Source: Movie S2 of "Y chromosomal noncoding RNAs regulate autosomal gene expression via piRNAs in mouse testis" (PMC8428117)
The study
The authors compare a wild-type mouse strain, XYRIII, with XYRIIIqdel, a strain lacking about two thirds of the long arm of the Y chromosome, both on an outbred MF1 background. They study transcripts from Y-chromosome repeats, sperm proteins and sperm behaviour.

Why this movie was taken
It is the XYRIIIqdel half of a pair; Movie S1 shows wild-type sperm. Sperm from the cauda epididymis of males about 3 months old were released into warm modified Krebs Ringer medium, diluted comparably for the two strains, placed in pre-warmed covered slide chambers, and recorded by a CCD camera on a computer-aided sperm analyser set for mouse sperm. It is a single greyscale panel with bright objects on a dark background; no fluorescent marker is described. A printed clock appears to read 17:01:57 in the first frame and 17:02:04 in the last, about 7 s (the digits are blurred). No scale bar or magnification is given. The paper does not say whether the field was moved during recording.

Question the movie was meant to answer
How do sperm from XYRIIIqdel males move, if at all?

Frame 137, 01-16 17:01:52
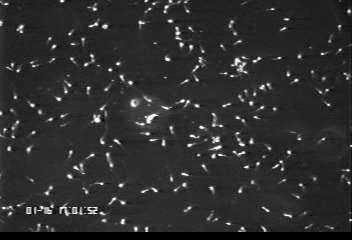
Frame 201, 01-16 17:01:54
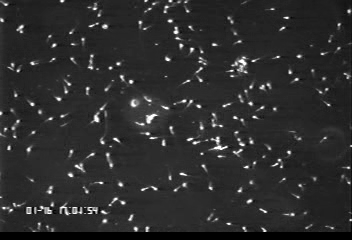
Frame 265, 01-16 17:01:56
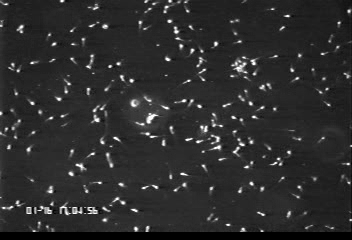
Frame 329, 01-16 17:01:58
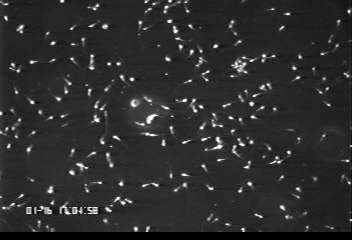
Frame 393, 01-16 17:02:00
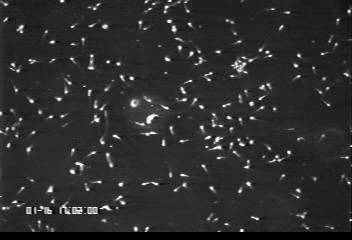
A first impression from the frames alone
A tethered sperm spins in one direction at a slow, nearly constant rate. Seen: the head stays in place while the visible tail points up (about 130), right (158), down-right (173), lower left (187), upper left (201) and up again (216). The same clockwise order repeats through about 287-316, 330-359, 388-416 and 431-474. One turn takes roughly 80-90 frames, near 2.8 s at about 30 frames per second, so about four to five turns with no obvious slowing. Closely spaced panels (130/137/144, 259/265/273) show small steps in the same sense, which argues against aliasing. The notes mention only a half-turn sweep. Inference: dynein works steadily for at least 12 s here, so energy supply and activation are not failing in this cell. One-way turning points to a constantly asymmetric bend or a chiral beat near the glass. Known: the notes cite spinning tethered mouse sperm. The unknown is whether this turn rate is low and one-sided in Yq-deleted sperm.

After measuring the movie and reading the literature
A stuck mutant sperm spins clockwise, unevenly
A sperm from a mouse lacking part of its Y chromosome is stuck by its head and swings round it clockwise about once every 2.7 seconds, but at least five normal sperm in the control movie spin too, at similar rates, and such spinning of stuck mouse sperm is already described.

What cannot be tested comes first. The movie does not resolve the whole tail, the side of the head facing the camera, or energy use, and there is one movie per strain. So nothing here tests why the cell turns, or whether the Y deletion matters.

What is seen is firm for one cell. The head of the chosen sperm stays put to within about 0.4 pixel, while the tail passes through every direction, clockwise on screen, for just over five turns between frames 77 and 503. The largest jump between frames after frame 120 is 63 degrees, so no hidden turns fit between frames, and panels two frames apart show the sweep directly. Successive turns took 2.17, 2.57, 2.90 and 3.24 s. The first reader's average is right, but the rate is not nearly constant: it wanders between about 0.2 and 0.5 turns per second. A beat of about 11 Hz as sampled rides on the slow turn.

I then applied one rule to all cells: at least 0.9 of a turn and no more than 5% of the time in reverse, followed by a look at the frames. In the mutant movie five of five accepted cells turn clockwise at 0.15 to 0.49 turns per second; one of them makes a single turn and then only beats. In the wild-type movie three of five accepted cells turn clockwise and two counter-clockwise, at 0.15 to 0.48. The chosen cell lies inside the wild-type range. The difference in sense is within chance (p = 0.44), and a dim mutant cell that failed the rule seems to go the other way. My earlier statement that both strains turn mostly clockwise did not survive: a second counter-clockwise wild-type cell turned up, and three clockwise ones dropped out.

The best explanation is ordinary tethered spinning. Babcock and colleagues described it in mouse sperm: a sperm stuck by its head cannot roll, so a lopsided beat swings it round the attachment, and the cheek facing the observer sets the direction. Tethered human sperm turn at 0 to 0.5 Hz with a smoothly varying rate, as here. That dynein goes on working in this cell is a fair inference, because the beat lasts; the lopsided beat itself is not resolved.

The source paper says in its Movie S2 caption that most motile mutant sperm move 'at the same position often in circles'. In the passages found it gives no rate or direction, and does not say that wild-type sperm also spin. What is left as new is a rate for a few Yq-deleted sperm that does not stand apart from the control. Whether mutant sperm turn one way only would need many more cells, filmed fast enough to see the hooked head.

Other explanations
1. Alias of a faster or opposite rotation, under 1%: largest raw step 63 deg, continuous in 2-frame panels.
2. Flow or field movement, under 1%: 169 of 173 bright heads in the same field fail the rotation rule; wild-type cells turn in both senses in one field.
3. Two tails mistaken for one, under 2% for the target: one stripe, one pivot, five turns. It does happen elsewhere, at (216,140).
4. Yq-specific one-sided turning, about 4%. For: 5 of 5 mutant cells clockwise against 3 of 5 wild type. Against: the difference is well within chance (Fisher two-sided p = 0.44 by hand; 5 of 5 alone p = 0.06), and a dim mutant cell at (299,55) appears to turn counter-clockwise.
5. Yq-specific slow turning, about 2%: rates overlap.
6. Chiral beat near glass as a contributor and not planar asymmetry, about 20%: cannot be tested here.

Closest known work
PMC4354980 (opened; Babcock 2014, mouse epididymal sperm): nearest. Sperm tethered at the head rotate round the attachment site ('spinning'); left cheek gives clockwise, right cheek counter-clockwise; attributed to beat asymmetry with rolling blocked. Same phenomenon; differs in high-speed imaging and no Yq deletion. Left as new: only a rate for Yq-deleted cells, not different from wild type.
PMC5680276 (opened): tethered human sperm turn at 0-0.5 Hz, varying smoothly. Same range and wandering; different species.
PMC9502204 (opened): clockwise path chirality of free murine sperm; not tethered.
PMC6839398 (opened): XYRIIIqdel sperm motility and shape; no tethered spinning in the passages read.
PMC8159377 (abstract only): beat of tethered mouse sperm.

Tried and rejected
My earlier claim that both strains turn mostly clockwise (11 of 12 cells) is withdrawn. With one rule applied to all, (195,170) and (270,88) fail (7% and 13% reverse time); (263,186) passes the rule but panels show no spinning cell; and a missed wild-type cell at (333,189) turns counter-clockwise. The count is now 8 of 10 clockwise (two-sided binomial p = 0.11, by hand), so no general sense bias is claimed.
Also failing the rule: mutant (251,103), (120,183), (200,126), which look clockwise in kymographs, and (299,55), counter-clockwise; wild-type (44,86), clockwise. Wild-type (133,46), (238,67), (80,167) passed the rule but are neighbours or blur; (222,79) may be an out-of-focus clockwise cell, not counted.
The signed-power census passed 23 mutant and 50 wild-type sites, mixed in sign and mostly passing neighbours, so it was not used. Absolute beat frequency is not claimed.

